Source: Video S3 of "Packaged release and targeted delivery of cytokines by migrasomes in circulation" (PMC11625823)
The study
The authors study how monocytes release cytokines such as TNF-α and IL-6, and whether migrasomes (large vesicles that form on the retraction fibres behind migrating cells) have a part in it. They use mice, primary monocytes and cell lines.

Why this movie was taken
To look at TNF-α in living cells on two surfaces. THP-1 cells (human monocytic line) were activated with 100 ng/mL PMA for 24 h, then plated on a fibronectin-coated dish (+FN, left), chosen to support migration, or an uncoated control dish (-FN, right). Yellow: fluorescent anti-TNF-α antibody, which the authors say labels the plasma membrane and a population of intracellular vesicles. Cyan: WGA, a lectin that stains cell membranes. Top row: TNF-α alone; bottom row: TNF-α and WGA merged. One frame every 180 s; the printed clock (HH:MM) runs from 00:00 to 01:54. The printed scale bar is 20 µm (the legend says 10 µm).

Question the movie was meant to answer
How is TNF-α distributed over time in cells on each surface, and does the distribution differ between them?

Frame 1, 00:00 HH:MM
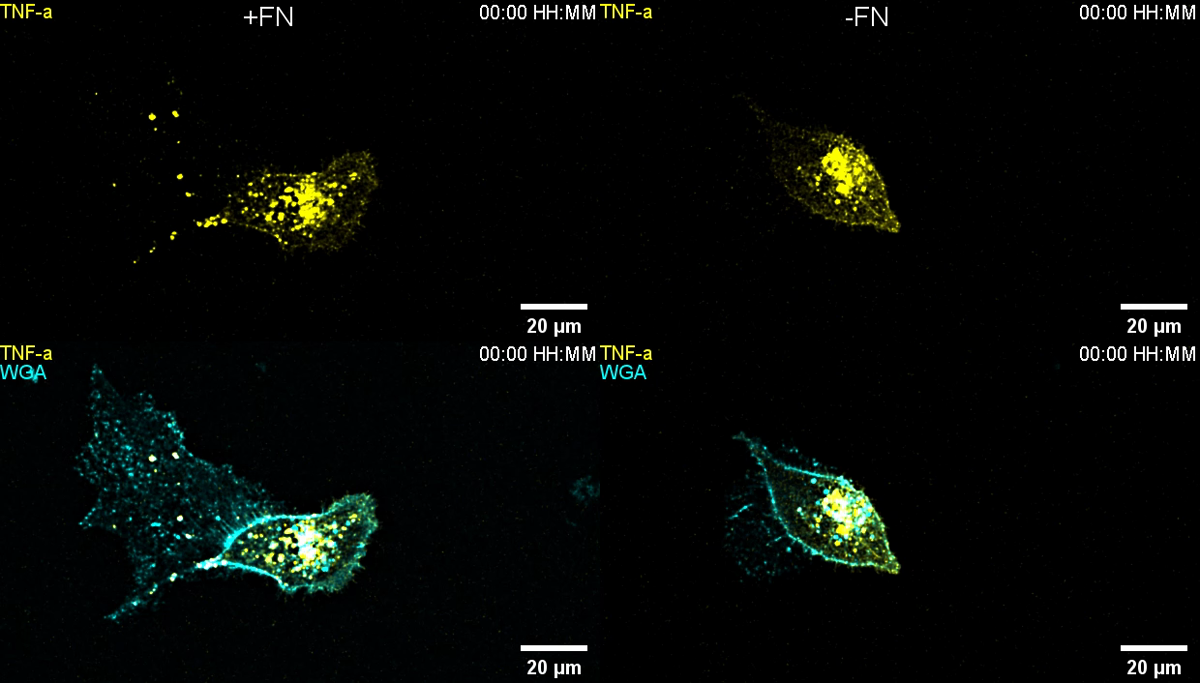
These are macrophage-like THP-1 cells, activated by PMA to make TNF-α. In macrophages generally, TNF-α is made as a transmembrane precursor, travels through the Golgi and recycling endosomes to the plasma membrane, and is shed there by the protease TACE. Migration could add another exit: as a cell pulls forward, integrins hold its rear to fibronectin, membrane is drawn into retraction fibres, and migrasomes swell on them. The movie asks whether TNF-α vesicles enter that trail, and whether this depends on the surface.

The fibronectin cell already looks polarized, with a broad lamella opposite a tapered rear. Behind it lies a wide WGA-stained sheet of fine strands and puncta, probably membrane left by migration before filming. TNF-α fills a dense central cluster of vesicles and dimmer plasma membrane, but vesicles also line up in the narrowing tail, and several bright TNF-α puncta, many WGA-positive, sit beyond the cell body. They could be migrasomes, though one frame cannot show how they formed.

The cell without fibronectin is spindle-shaped, its TNF-α vesicles gathered centrally. It has a small WGA-positive patch alongside, so it is not trail-free, but that patch carries almost no TNF-α. Because the antibody was applied to living cells, some internal signal may be endocytosed label rather than newly made cytokine.

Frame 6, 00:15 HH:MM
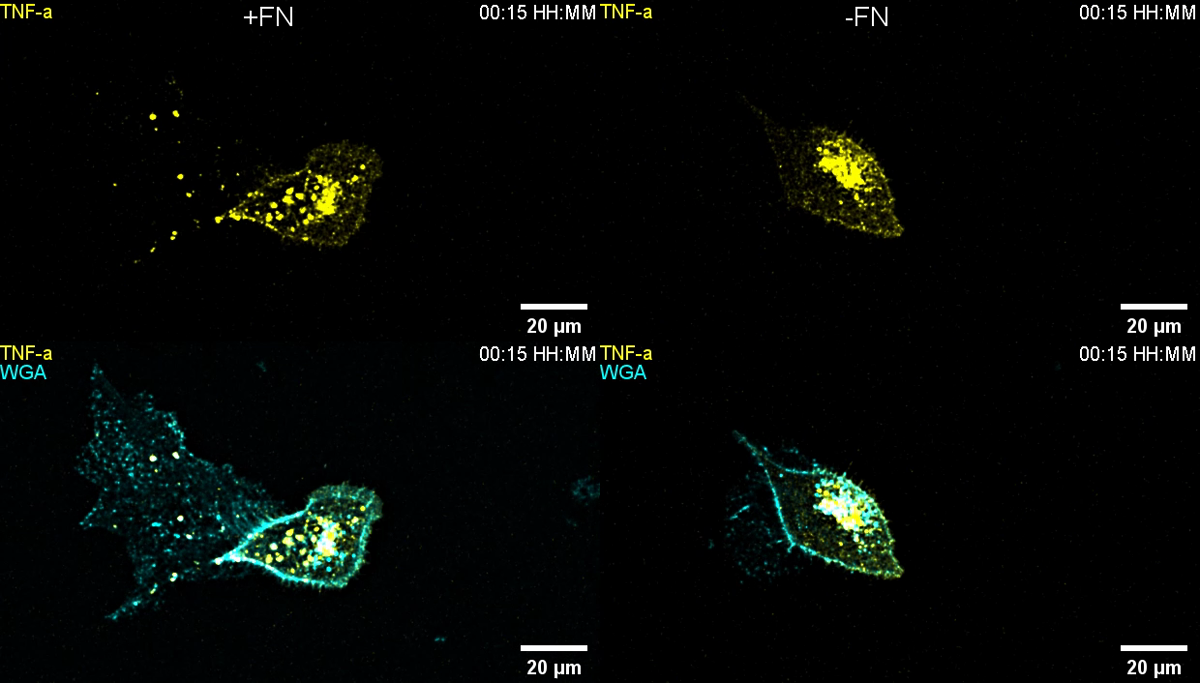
The fibronectin cell is slowly pulling its rear forward while its front reshapes. The tapered tail has advanced about 5 µm on the printed scale bar, and the vesicle cluster has shifted forward with it. At the front, a narrow protrusion has broadened into a rounded lamella with little net advance, so the cell has shortened, probably by actomyosin contraction against a rear still held by integrins.

The WGA-stained sheet and its bright TNF-α puncta have stayed put while the cell moved, which supports substrate-attached material left behind rather than vesicles still inside a living lamella. Fine strands still link it to the rear edge. Most TNF-α vesicles in the tail moved up with it, and no new bright punctum has clearly been shed.

Without fibronectin, the cell hardly moves. The thin process it already had at 00:00 keeps its tip, its concave side shifts by about 1 µm at most, and its opposite tip extends 1–2 µm. Its TNF-α vesicles stay in the same central cluster, with only faint label in the process, so an elongated, anchored tail does not by itself draw vesicles in.

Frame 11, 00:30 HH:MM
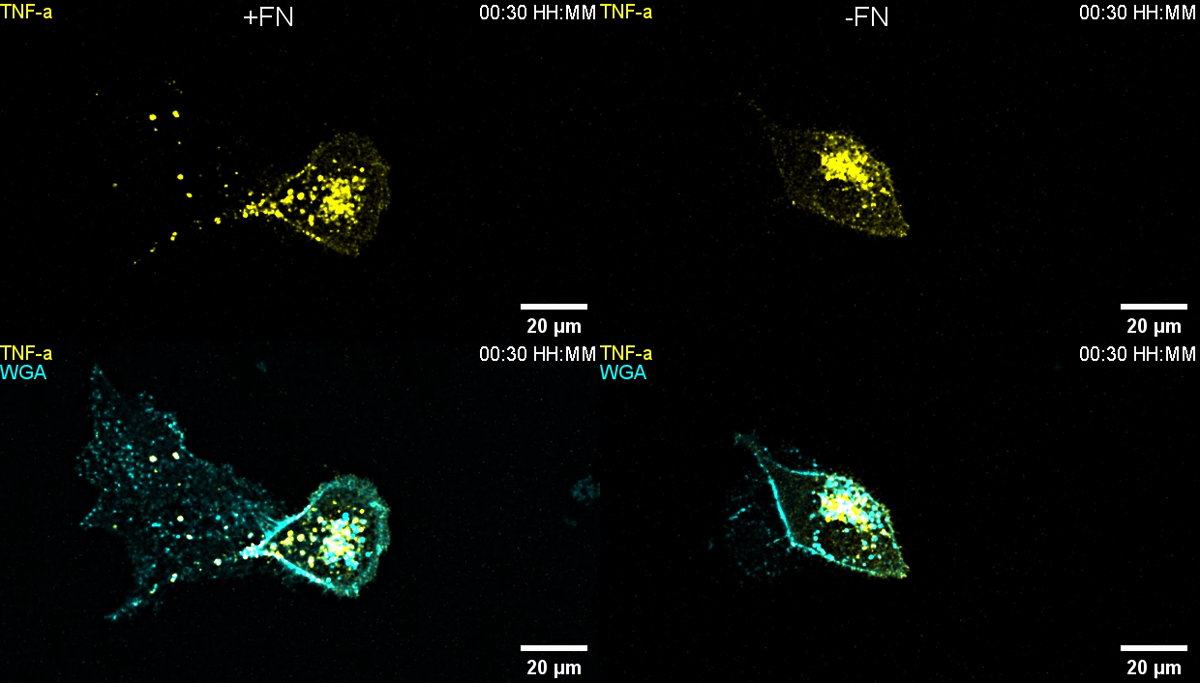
The fibronectin cell has now left a bright TNF-α punctum behind, the first clear deposition seen during filming. The punctum sat at the tail tip at 00:15 and has stayed at that spot while the rear withdrew about 8 µm. It carries WGA, so it is membrane-bound and could be a migrasome or a torn-off tail fragment; these frames cannot separate the two.

The front has opened into a smooth fan, advancing only 2–3 µm but widening, probably through Arp2/3-driven actin assembly, while myosin contraction pulls in the rear. The main vesicle cluster has moved forward with the body, yet other TNF-α vesicles are now crowded into the narrowing tail, poised where membrane is being shed. One large vesicle near the tail base has kept its place on the dish since 00:21 while the cluster moved on, so the tail is at least partly closing around vesicles that have stopped moving. Directed transport could still add others.

Without fibronectin, the cell extends its far tip slightly but its rear process and concave edge hold. Most of its TNF-α vesicles remain central. One positive for both TNF-α and WGA appeared in the process at 00:21 but was no longer there at 00:24, so a vesicle can enter a process without being deposited.

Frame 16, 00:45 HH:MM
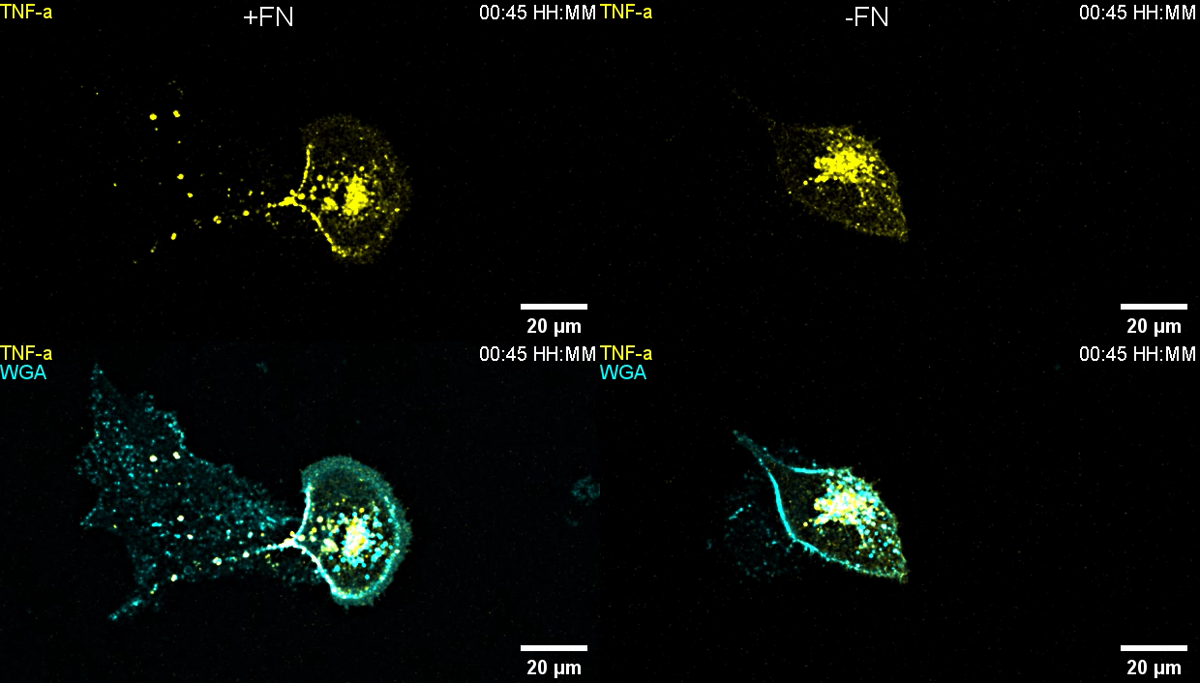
The fibronectin cell now migrates as a whole. Its lamella has advanced about 6 µm and spread sideways, while its tail has withdrawn roughly 12 µm, leaving a row of TNF-α puncta along the strand that still tethers it. Some mark where vesicles had crowded into the tail at 00:30, so part of that pool was left behind while most of the central cluster moved forward. The new puncta are WGA-positive and fit migrasomes forming on a retraction fibre, though beads of collapsing tail membrane would look similar.

The rear has drawn into a concave arc between the tether and the spreading flanks, as expected for a contractile edge under tension. TNF-α and WGA both brighten along it, so surface TNF-α may be gathering there, or membrane may simply be folding or standing more steeply in the optical section.

Without fibronectin, the cell keeps its anchored process and central TNF-α vesicles. It barely moves and deposits nothing clear, consistent with deposition depending on rear withdrawal.

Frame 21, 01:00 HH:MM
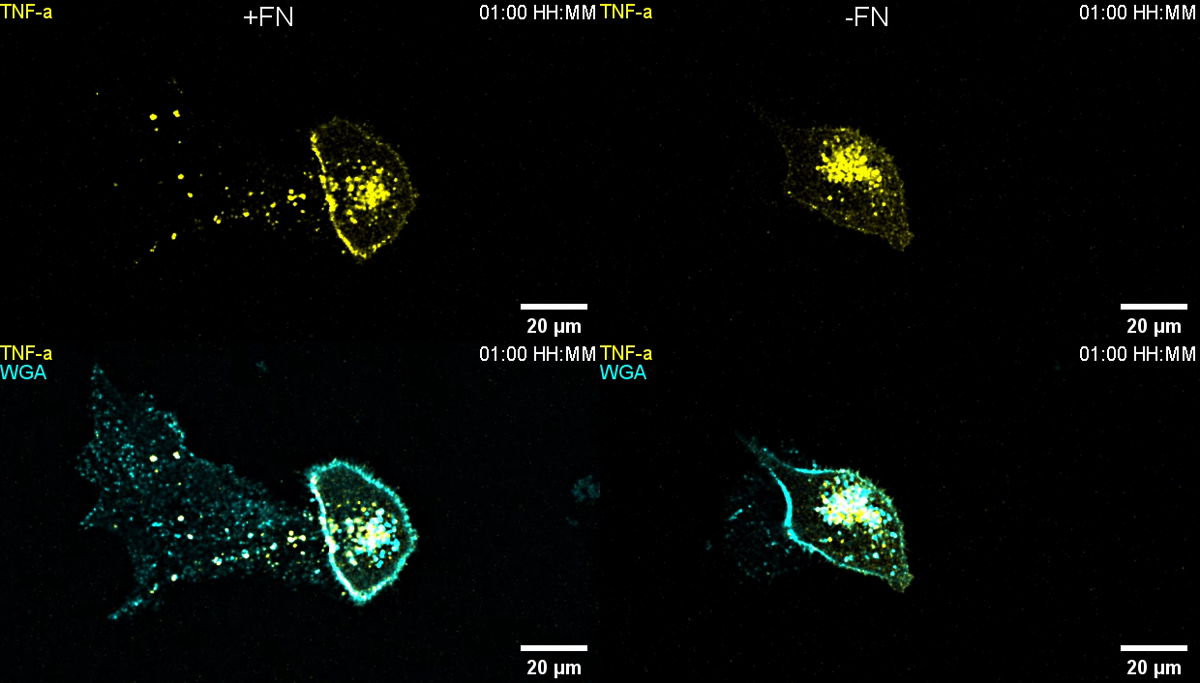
The fibronectin cell has freed its tail. The rear held its pointed attachment until about 00:51, then let go; by 00:57 the concave arc had straightened, its middle withdrawing roughly 10 µm, as expected when adhesions or the tether fail under contractile tension. A cluster of TNF-α puncta stayed where the tail base had been, extending the earlier row, while the main vesicle pool went forward with the cell. Two of these puncta are vesicles that had already held the same spots inside the tail, one since 00:21 and one since 00:33, so the withdrawing rear left fixed vesicles behind rather than budding these two afresh. Some new puncta carry relatively little WGA, so not all are clearly migrasomes.

With release, the broad lamella gave way to a narrow, jagged, WGA-bright rim with only about 2 µm of net advance, probably membrane ruffling or folding as tension changed. Where rim and rear are equally WGA-bright, the rear carries about twice the TNF-α, so membrane folding alone explains the rear signal poorly and local TNF-α enrichment is favoured.

Without fibronectin, the concave edge withdraws 2–3 µm and the tip of the process thins but stays attached. TNF-α vesicles remain central, and this small withdrawal leaves no bright punctum.

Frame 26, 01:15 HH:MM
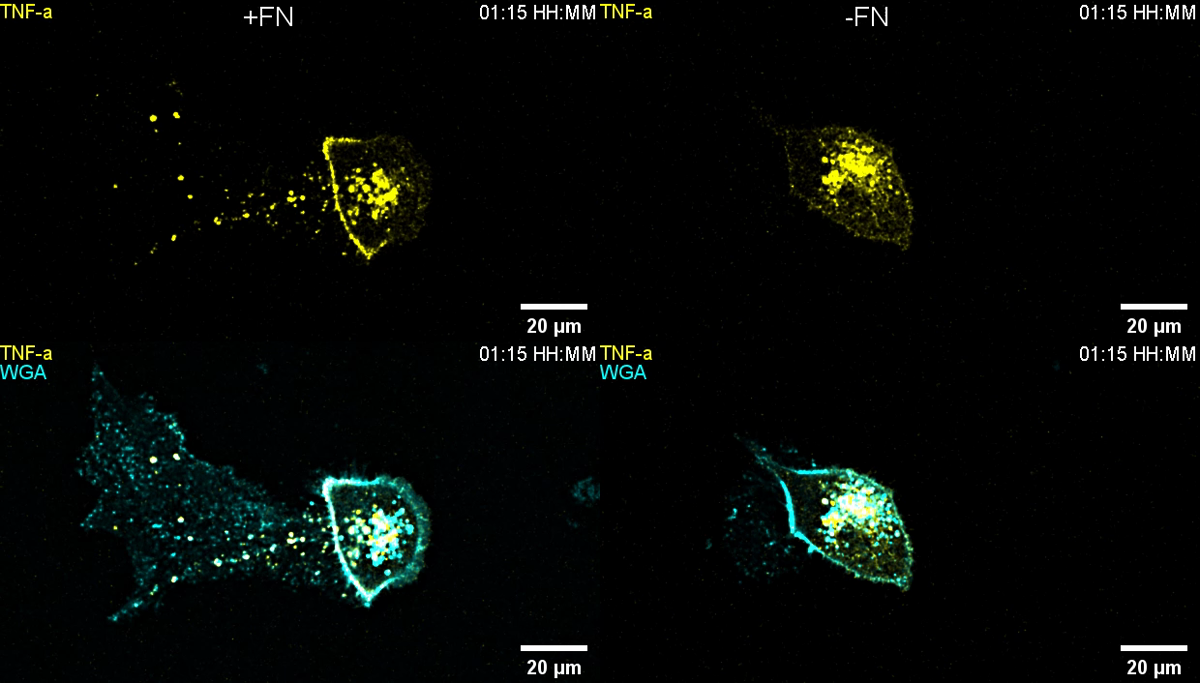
The fibronectin cell is rebuilding its front after the tail release. The WGA-bright rim lasted until about 01:09, then a thin lamella spread beyond it, probably through renewed actin assembly. Front and rear have each advanced about 3–4 µm.

One flank has drawn in by roughly 5 µm, leaving short WGA-stained fibres that look like retraction fibres. As that flank withdrew, TNF-α brightened along it, continuous with the rear edge, while the new lamella stays dim. The enrichment thus follows retracting margins, perhaps because surface TNF-α is carried rearward by membrane or cortical flow, or is delivered there. The fresh fibres carry little TNF-α. The older puncta hold their positions, and at most a few small ones now sit just outside the rear, so deposition has slowed along with withdrawal.

Without fibronectin, the cell stays anchored and its vesicle cluster loosens, partly toward the rear, but none is shed. Its concave edge is WGA-rich yet TNF-α-poor, so a drawn-in edge alone does not gather TNF-α.

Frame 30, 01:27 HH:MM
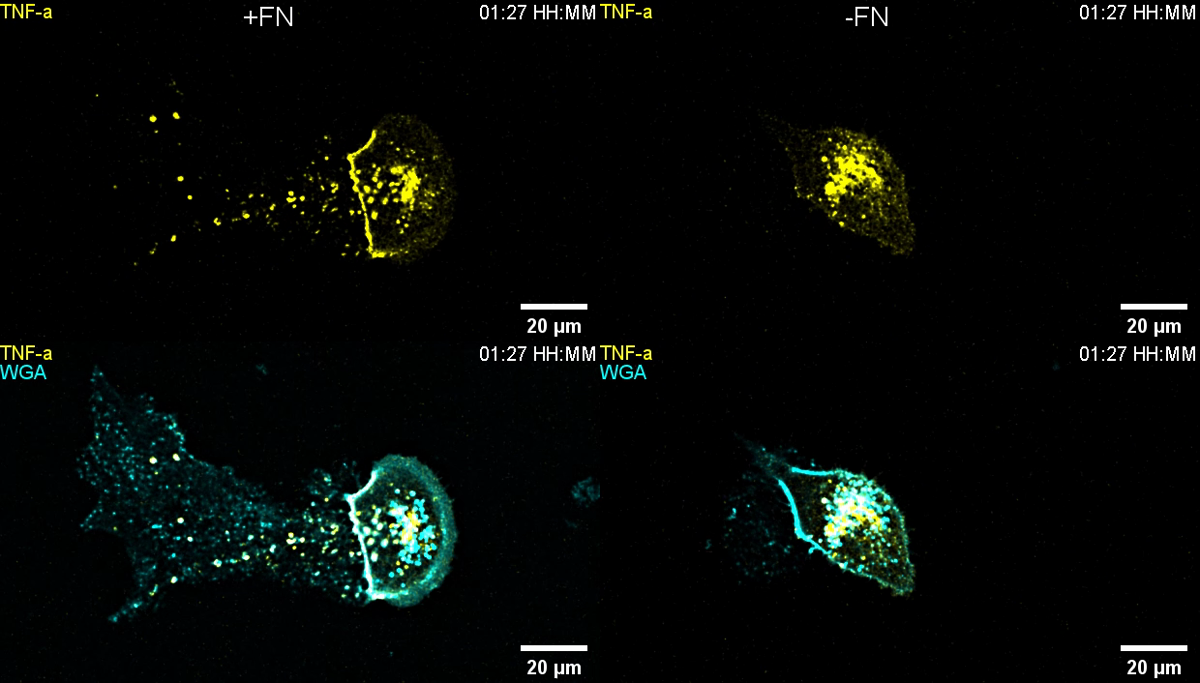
The fibronectin cell has returned to steady crawling, its rear now keeping pace with its front. The lamella has widened into a crescent and advanced about 8 µm, probably driven by branched actin assembly. Most of the rear has withdrawn about 7 µm, although one corner lags, probably where adhesions still hold it.

Deposition has picked up again with withdrawal: small TNF-α puncta, many WGA-positive, now lie just outside the vacated rear, including near the flank fibres that were TNF-α-poor at 01:15. They fit young migrasomes, but their origin is not resolved. Surface TNF-α remains concentrated along the rear and its concave corner, while the expanding lamella stays dim.

Inside, the vesicles have spread apart. Large TNF-α- and WGA-positive ones trail toward the rear, while TNF-α-poor, WGA-positive ones lie mostly nearer the front. Several of the trailing vesicles have kept their places on the dish since about 01:21 while the body moved over them. They therefore lag because they are held or not carried along, perhaps tethered near adhesions, and active rearward transport is not needed to explain them. In L929 cells, Myosin-5a does drive secretory carriers to the rear (PMC11291916); no such directed run is seen here.

Without fibronectin, the cell stays anchored; its vesicles rearrange centrally without clear deposition.

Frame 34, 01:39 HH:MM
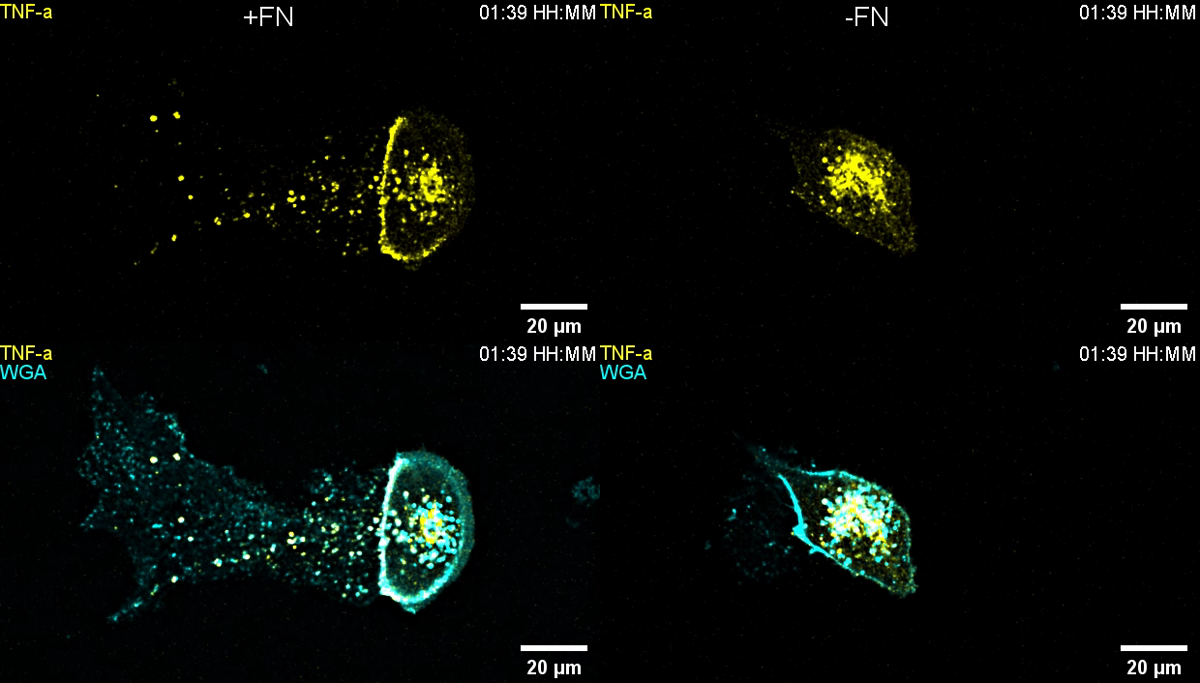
The fibronectin cell has let go of its lagging rear corner and straightened its back edge, as expected when the last strong adhesions there give way under contractile tension. The corner withdrew about 10 µm, starting by 01:30, while the other end of the rear moved only about 3 µm and the front advanced about 6 µm. The ground it vacated carries new small TNF-α puncta, several WGA-positive, so shedding again accompanies rear withdrawal. At least one of them had sat at the same spot inside the cell since 01:21, before the rear passed over it.

TNF-α still outlines the whole rear and now extends further round one flank, where WGA also brightens. That flank has hardly drawn in, so enrichment may precede retraction or mark folding membrane there. The leading lamella stays dim.

Internally, WGA-positive, TNF-α-poor vesicles lie ahead of and beside the TNF-α-rich centre, and almost none lie in the rear few micrometres, where double-positive vesicles remain. The front-to-rear difference seen at 01:27 therefore persists.

Without fibronectin, the cell remains anchored. Its vesicles shuffle centrally, and its WGA-rich concave edge gains no clear TNF-α and sheds no puncta.

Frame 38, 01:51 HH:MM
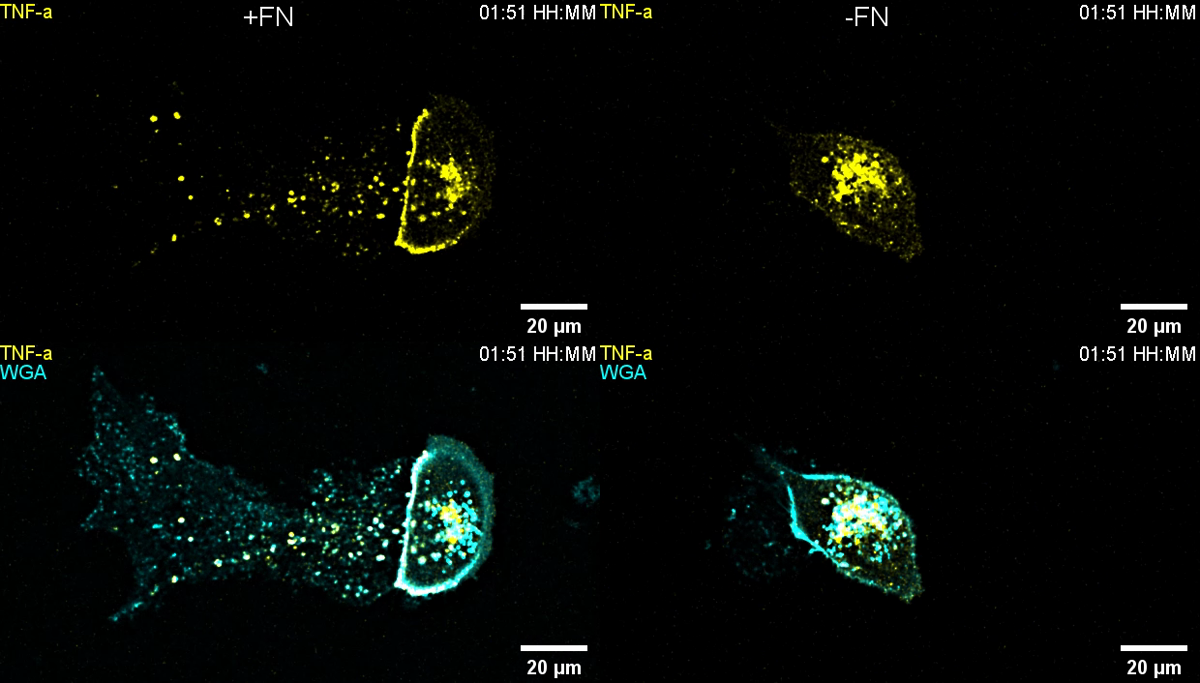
The fibronectin cell keeps crawling but veers slightly. Its front has advanced about 6 µm and its lamella has spread about 4 µm toward one flank, while the opposite, TNF-α-rich flank has lost its thin fringe and drawn in by a similar distance. That enrichment was already present at 01:39, so here it preceded visible retraction.

The middle of the rear has withdrawn about 7 µm, leaving more puncta positive for both TNF-α and WGA. Some lie exactly where vesicles sat just inside the rear at 01:39: the edge passes over them while they stay put, and two of these had not moved on the dish since 01:30. They may be internal vesicles left behind as the rear thins, or structures already anchored beneath the cell; the optical section cannot separate these, and neither is simple budding on an exposed fibre.

The compact TNF-α pool travels forward with the cell. TNF-α-poor, WGA-positive vesicles now lie on all its sides, some close to the rear, so the front-to-rear difference has weakened since 01:39.

Without fibronectin, the cell remains anchored, its vesicles regroup centrally, and it sheds no clear puncta.

